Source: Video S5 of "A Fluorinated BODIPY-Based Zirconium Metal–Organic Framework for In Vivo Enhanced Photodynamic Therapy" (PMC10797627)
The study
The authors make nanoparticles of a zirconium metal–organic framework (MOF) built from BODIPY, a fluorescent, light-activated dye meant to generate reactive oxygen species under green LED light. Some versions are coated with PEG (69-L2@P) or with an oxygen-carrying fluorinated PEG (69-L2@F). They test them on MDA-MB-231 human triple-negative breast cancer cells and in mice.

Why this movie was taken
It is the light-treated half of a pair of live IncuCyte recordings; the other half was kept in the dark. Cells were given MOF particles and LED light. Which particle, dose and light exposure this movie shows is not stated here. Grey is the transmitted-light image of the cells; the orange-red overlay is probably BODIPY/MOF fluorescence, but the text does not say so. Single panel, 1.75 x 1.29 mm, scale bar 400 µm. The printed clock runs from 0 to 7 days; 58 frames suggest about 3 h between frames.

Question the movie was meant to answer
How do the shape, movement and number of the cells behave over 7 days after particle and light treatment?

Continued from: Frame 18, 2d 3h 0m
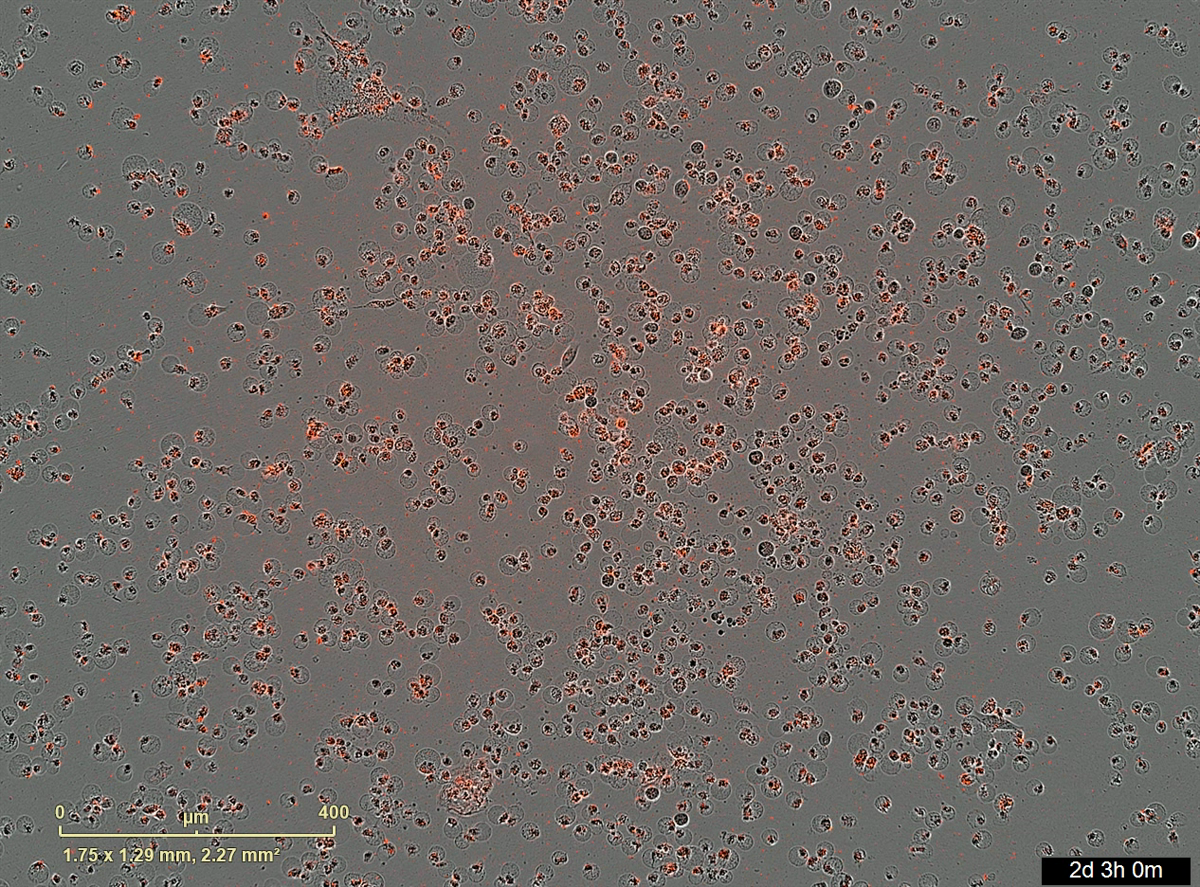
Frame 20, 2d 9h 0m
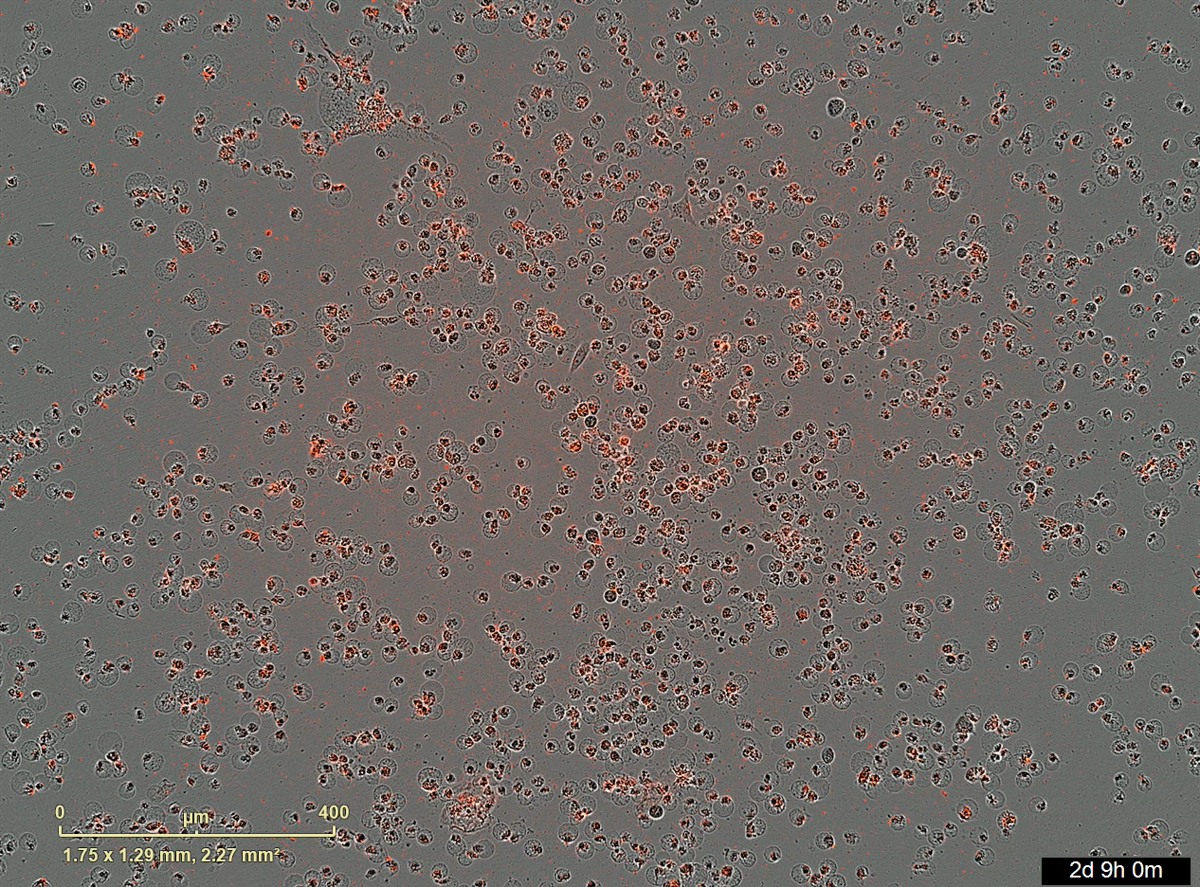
Another MDA-MB-231 cell recovers its adhesion among the corpses. In the upper centre, a smooth, dark body, round from at least 39 to 48 h and oval at 51 h, gives way by 54 h to a flattened, three-cornered cell, which remains spread at 57 h. Flattening into corners takes new integrin adhesions and actin-driven protrusion, so this was a living cell that had temporarily rounded. Rounding for nine hours or more is too long for ordinary mitosis, and no daughters emerge, so recovery from sublethal damage fits better.

The central spindle keeps its slim form and creeps about 25 µm past its dead neighbours, some 4 µm per hour, so it still turns over its adhesions, though slowly. The lower-right migrant stays active too: it lies obliquely among the corpses at 54 h and is a compact body beside a ballooned one, some 50 µm away, at 57 h. Two survivors are therefore still crawling. The tailed body left of centre keeps its shape and place, and could be a survivor or a stuck remnant.

Nearly all the other bodies, including the collapsed giant cell, keep their arrangement and their MOF-bearing granules. Survivors are re-establishing shape, but their numbers show no clear regrowth.

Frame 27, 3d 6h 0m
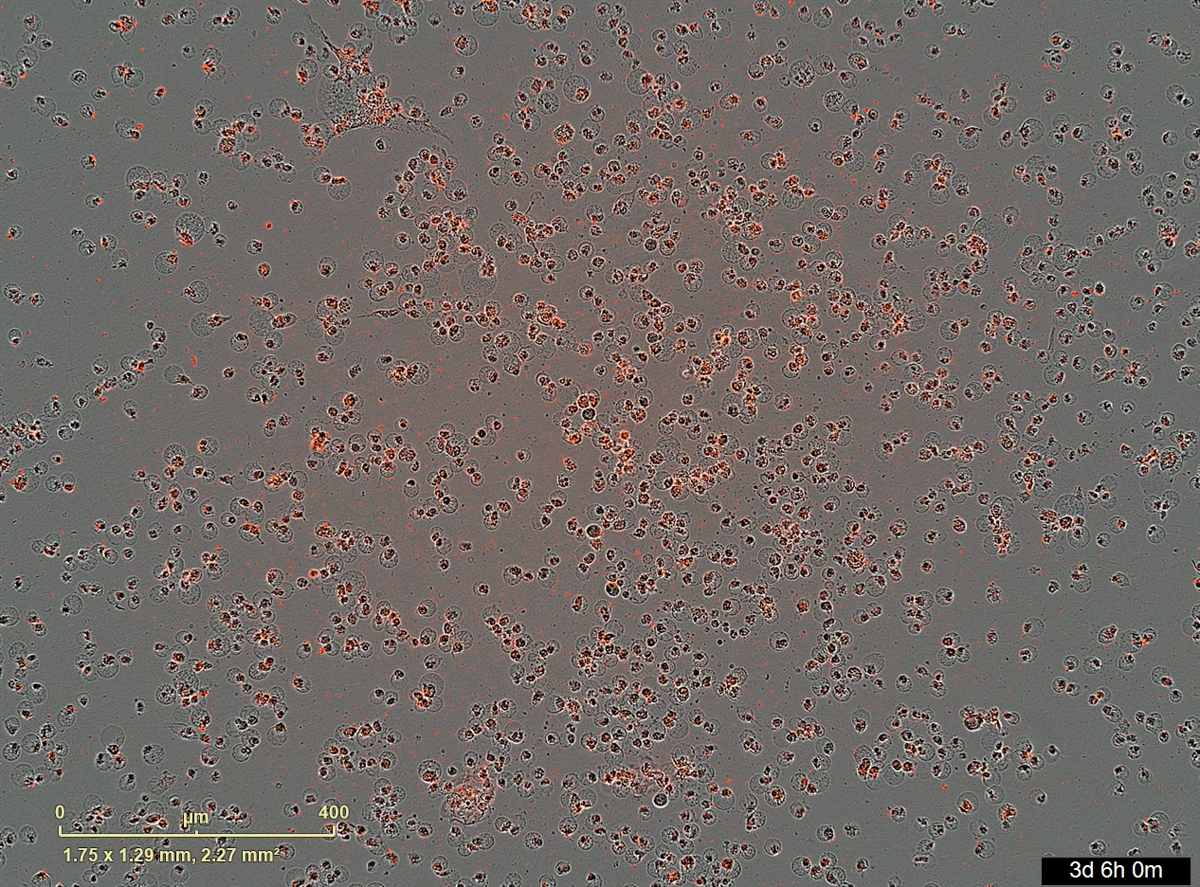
The tracked surviving MDA-MB-231 cells fail one after another rather than founding a recovering population. The three-cornered cell stays spread to 72 h, then by 75 h is a bright, rounded body with a dark droplet beside it, and by 78 h a granular body with a pale blister. It had re-spread for most of a day, yet then died in place by the same rounding and swelling as its neighbours. The central spindle creeps about 40 µm more, still slender at 75 h; at 78 h it is gone, and a fresh granular body with a pale halo lies about 35 µm away, probably its corpse.

The lower-right cell lasts longest. It crawls among the corpses, alternately stretching and rounding, with moves of up to about 70 µm in 3 h, and nearby ballooned bodies shift with it as if dragged by its traction. It is still elongated at 75 h and round at 78 h.

A large, smooth, round cell near the upper right also fades into a pale, granular ghost over roughly 60–66 h. Unrepaired DNA, mitochondrial or lysosomal damage could explain such late losses.

The tailed body left of centre has kept its outline and place throughout, so it is more probably a fixed remnant. Elsewhere most corpses and their presumed MOF signal barely change. I see no net regrowth.

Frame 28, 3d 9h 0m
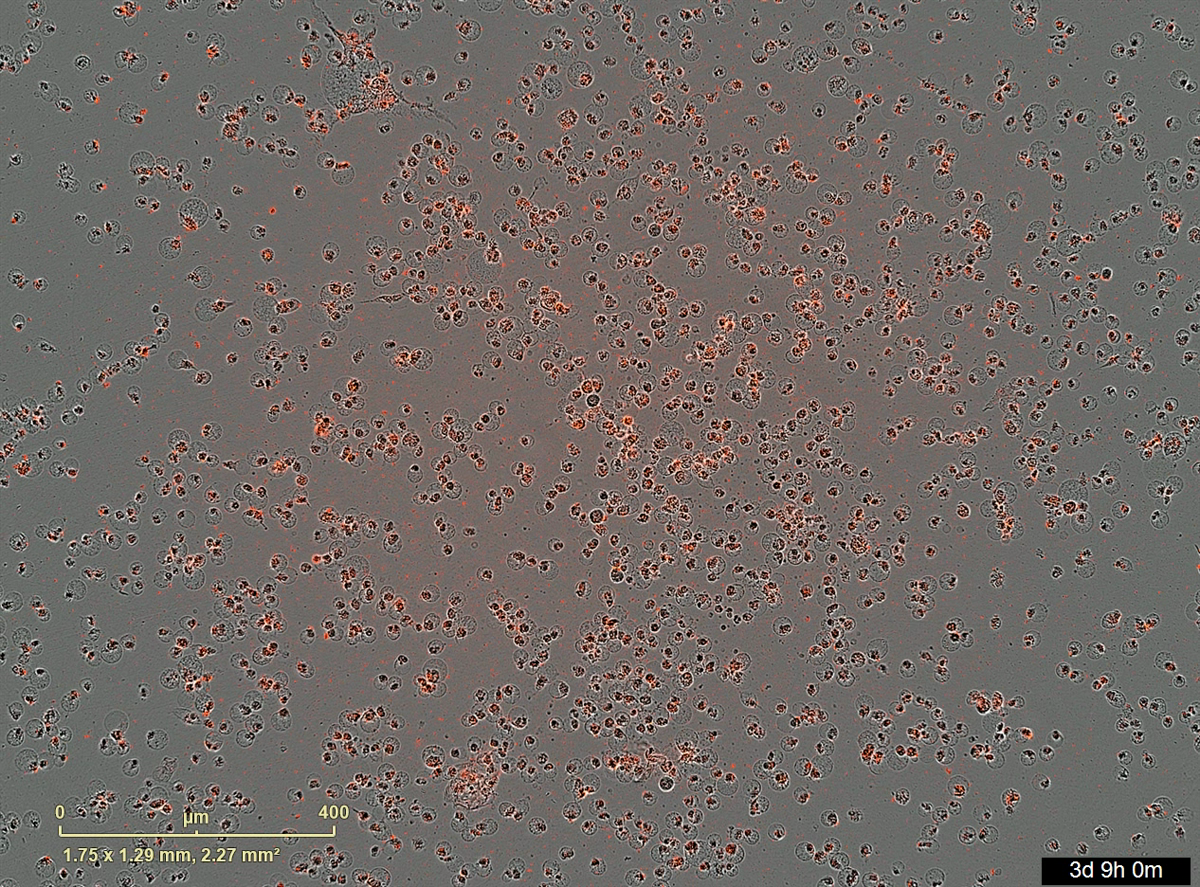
Almost the whole MDA-MB-231 population stays in a fixed, dead state. Most corpses keep their balloons, coarse granules and mutual arrangement, and their common displacement is a field shift. The collapsed giant cell keeps its retraction strands, and the tailed body left of centre moves only with its neighbours, which supports reading both as fixed remnants rather than slow crawlers. Not every corpse is anchored, however: two ballooned bodies near the centre, one of them probably the failed spindle, shift together by about 40 µm, and a large granular mass newly arrives on the right. Moving as a pair fits fluid drift better than crawling. Presumed MOF signal stays with the granular bodies and shows no clear spread.

A few smooth, dark, sharply rimmed round cells near the centre and below it stand out from the granular corpses and are unchanged after 3 h. Their membranes may still be intact, but they neither re-spread nor divide. Normal mitotic rounding usually resolves within an hour or two, so arrested or dying cells fit better. The lower-right migrant also stays round, in contact with a corpse. A thin, straight rod near the right, evenly wide along its length, is more probably a fibre than a cell. Nothing indicates regrowth.

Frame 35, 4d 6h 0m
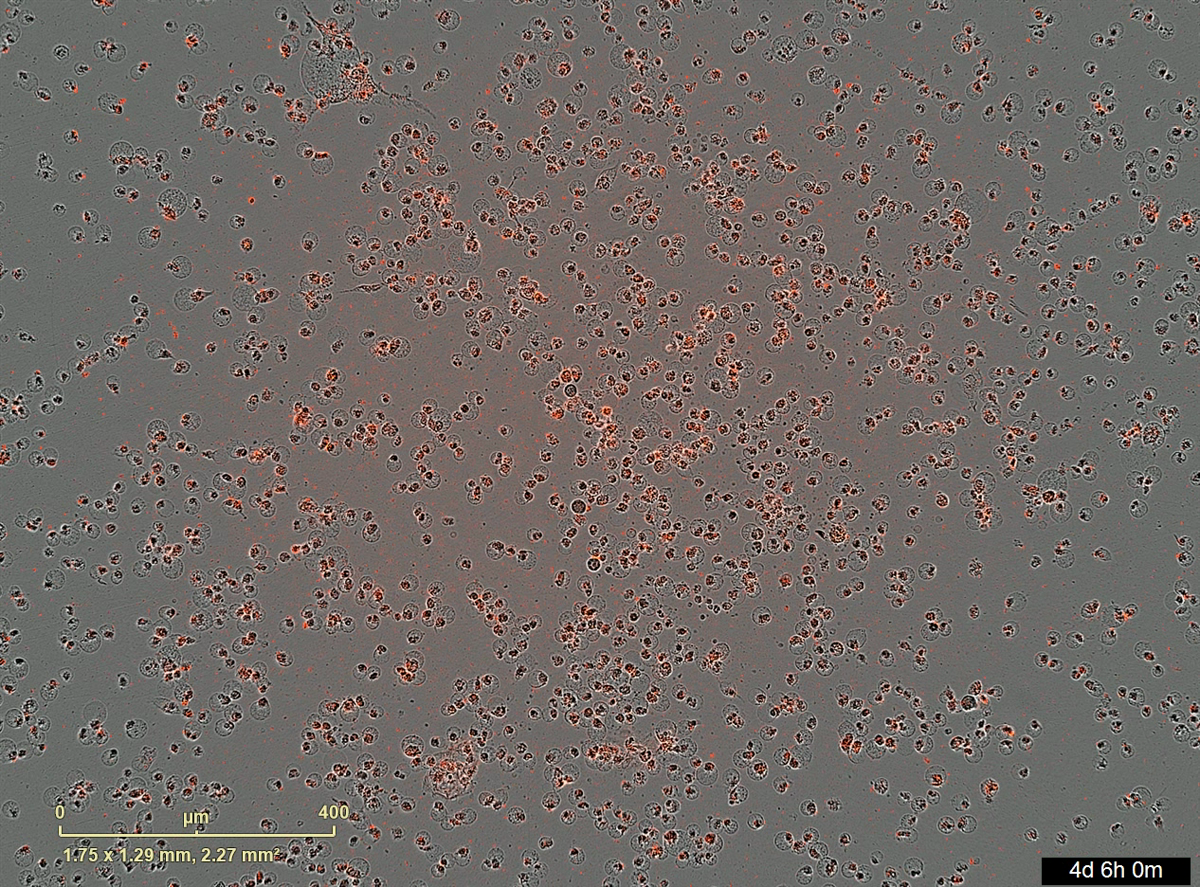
The MDA-MB-231 population stays in its dead end-state for another 21 h. The balloons, granular remnants and collapsed giant cell keep their mutual arrangement and move only with the field, so whatever holds the corpses to the plastic, probably residual adhesions or matrix, lasts without living contractility. The presumed MOF signal stays with the remnants and shows no large gain or loss.

The two smooth, dark round cells near the centre remain round throughout, neither spreading nor splitting. That is far too long for normal mitosis and supports terminal arrest or death with the membrane still partly intact; prolonged mitotic arrest cannot be excluded.

The smooth, dark body in the lower-right clump is probably the former migrant. It creeps about 20 µm along the corpses by 87 h and then holds its place, round, so it has probably lost the adhesion and traction that carried it for the previous days. The thin rod on the right turns and shifts among the corpses while staying straight and evenly wide, which suits a loose fibre better than a crawling cell, whose ends should reshape as it travels. I see no division or colony, so regrowth remains absent.

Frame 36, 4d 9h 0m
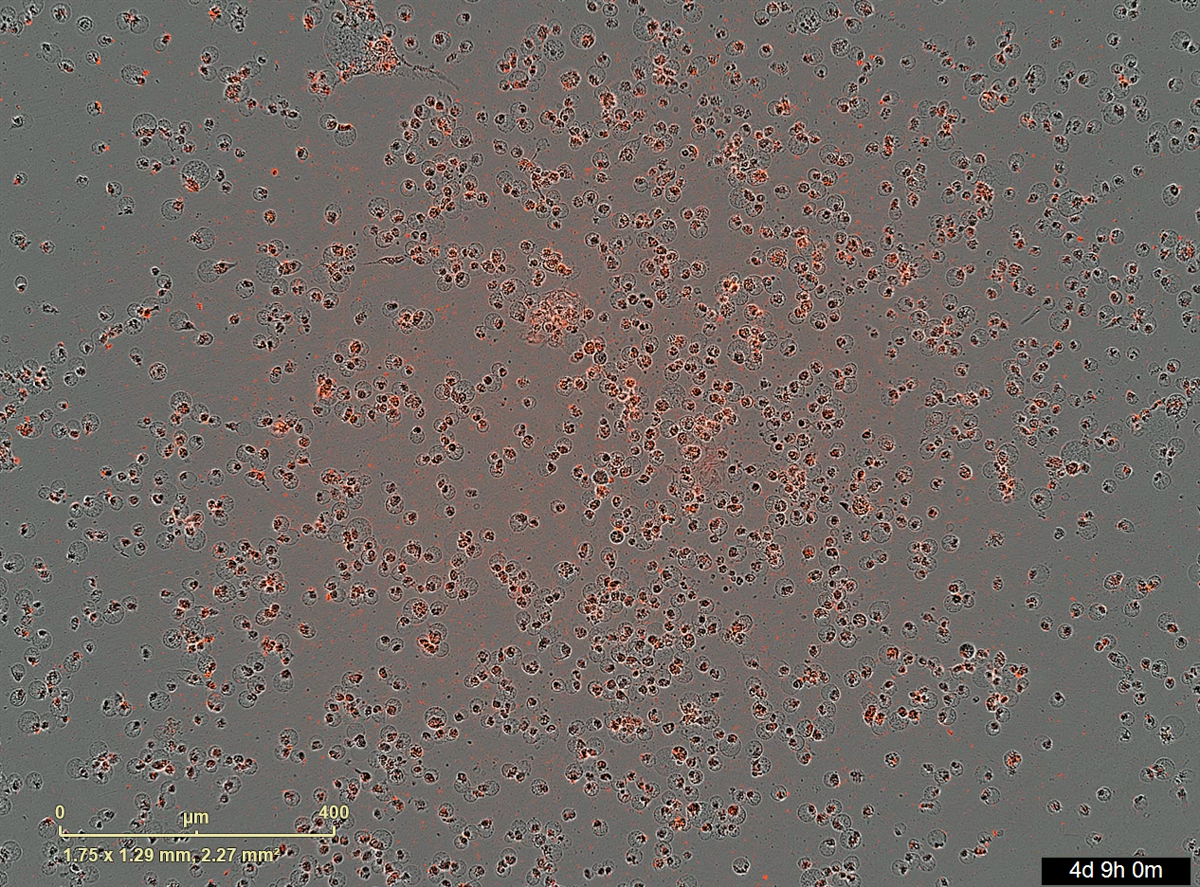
Most MDA-MB-231 corpses remain anchored for these 3 h while loose material moves among them. They keep their balloons, MOF-bearing granules and mutual arrangement, and the collapsed giant cell moves only with the field. Both fibrous aggregates, however, leave the lower centre; matching tangles now lie hundreds of micrometres away, a compact one in the upper centre and a fainter one in the central crowd. Such distances exceed what the few surviving cells could produce, so fluid motion probably carried them. This weakens my earlier suggestion that cell traction moved and compacted them.

The same disturbance reaches weakly held cells. The round lower-right survivor jumps about 50 µm after more than 12 h at rest, and bodies in its clump are rearranged with it, so it was probably swept along and no longer grips firmly. One of the two dark, round cells near the centre is nudged about 10 µm and its interior looks coarser; neither spreads nor divides. The thin rod on the right has turned and sits about 50 µm from its expected place, still straight, as a drifting fibre would. No regrowth is apparent.

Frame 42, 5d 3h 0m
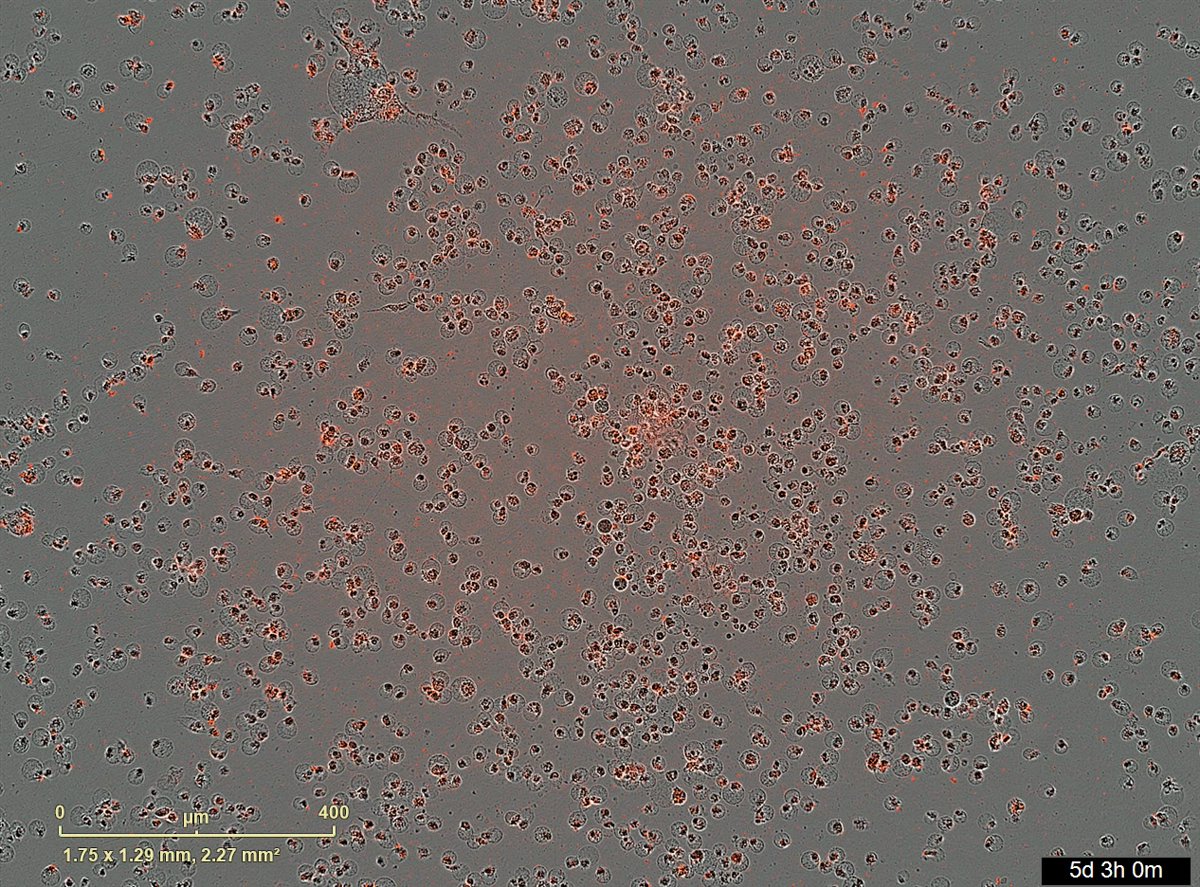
The MDA-MB-231 population shows no biological recovery over these 18 hours. Most corpses keep their balloons, MOF-bearing granules and mutual arrangement, and the collapsed giant cell and the tailed body left of centre move only with the field. Residual adhesions or matrix still seem to hold them.

The compact fibrous aggregate stays put until 5d 0h, then lies about 160 µm farther toward the dense centre, relative to the fixed corpses, by 5d 3h. Living cells would pull gradually. A single jump, arriving with a large field shift, fits loose material carried by fluid when the plate was probably moved, which further weakens cell traction.

The last intact-looking round cells now diverge. One near the centre has faded to about half its day-3 darkness and turned coarsely textured, probably because its membrane finally leaks, while the other stays smooth and dark. Neither spreads nor divides. The lower-right former migrant is displaced about 30 µm in the same jump as the aggregate, stays round and is becoming granular, so it too is probably dying. The thin rod on the right keeps its straight form as it shifts, and gives no evidence of survival. No colony appears.

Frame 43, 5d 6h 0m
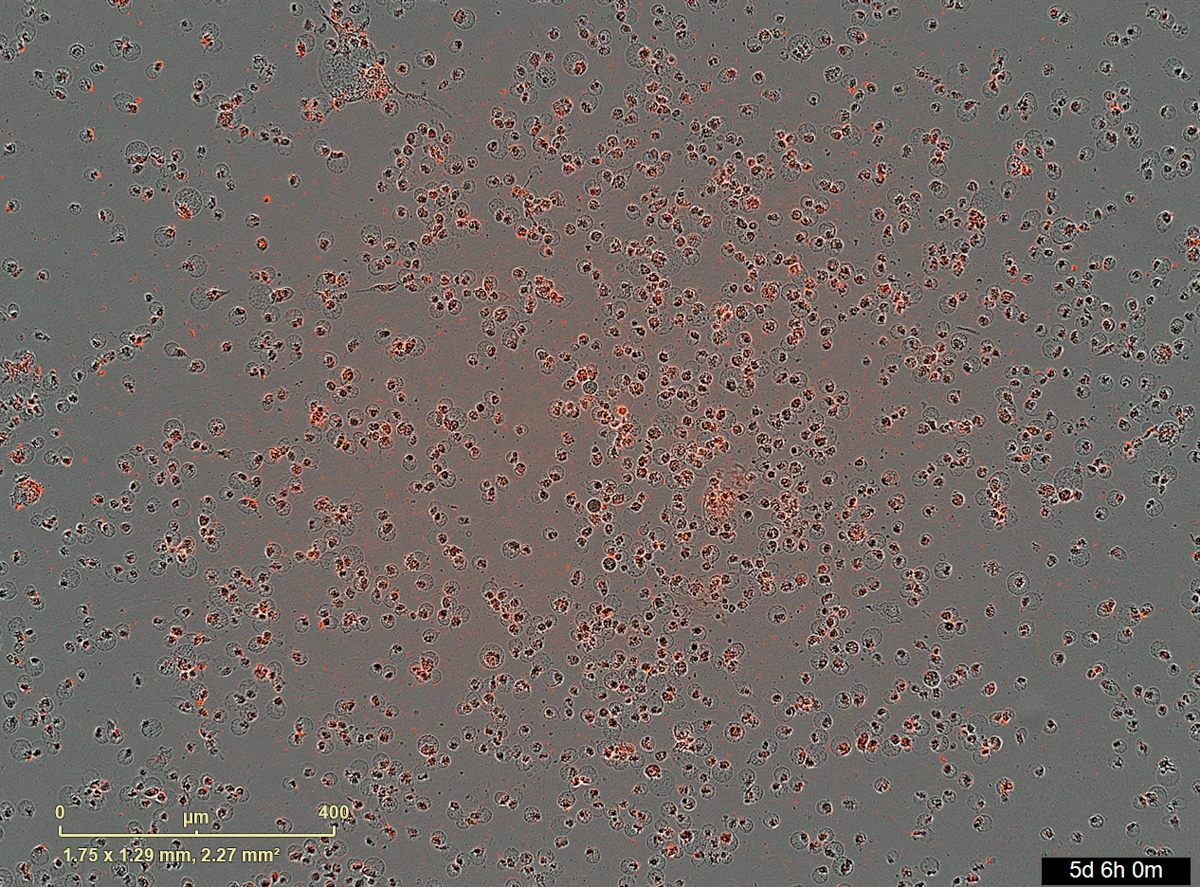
The MDA-MB-231 corpses stay fixed for another 3 h while the compact fibrous aggregate leaves the dense centre. Measured against those corpses, the tangle has travelled roughly 190 µm toward the lower right. That is over 60 µm per hour, again with a field shift, so fluid motion or plate handling fits better than pulling by the few possible survivors.

Its departure acts as a small test of attachment. The granular bodies beneath it keep their arrangement, and one strongly loaded remnant keeps its presumed MOF signal in place. Those corpses are therefore held to the plastic more firmly than the tangle, and at least some of that signal belongs to the remnants rather than to loose fibres. The crowded lower-right clump is less secure: several of its bodies are scattered in the same interval.

Of the two round cells near the centre, one is now pale and coarsely textured and the other still smooth and dark; neither spreads nor divides. The giant cell and tailed body move only with the field. The thin rod on the right has swung again without bending, as a loose fibre would. No colony or other sign of regrowth appears.

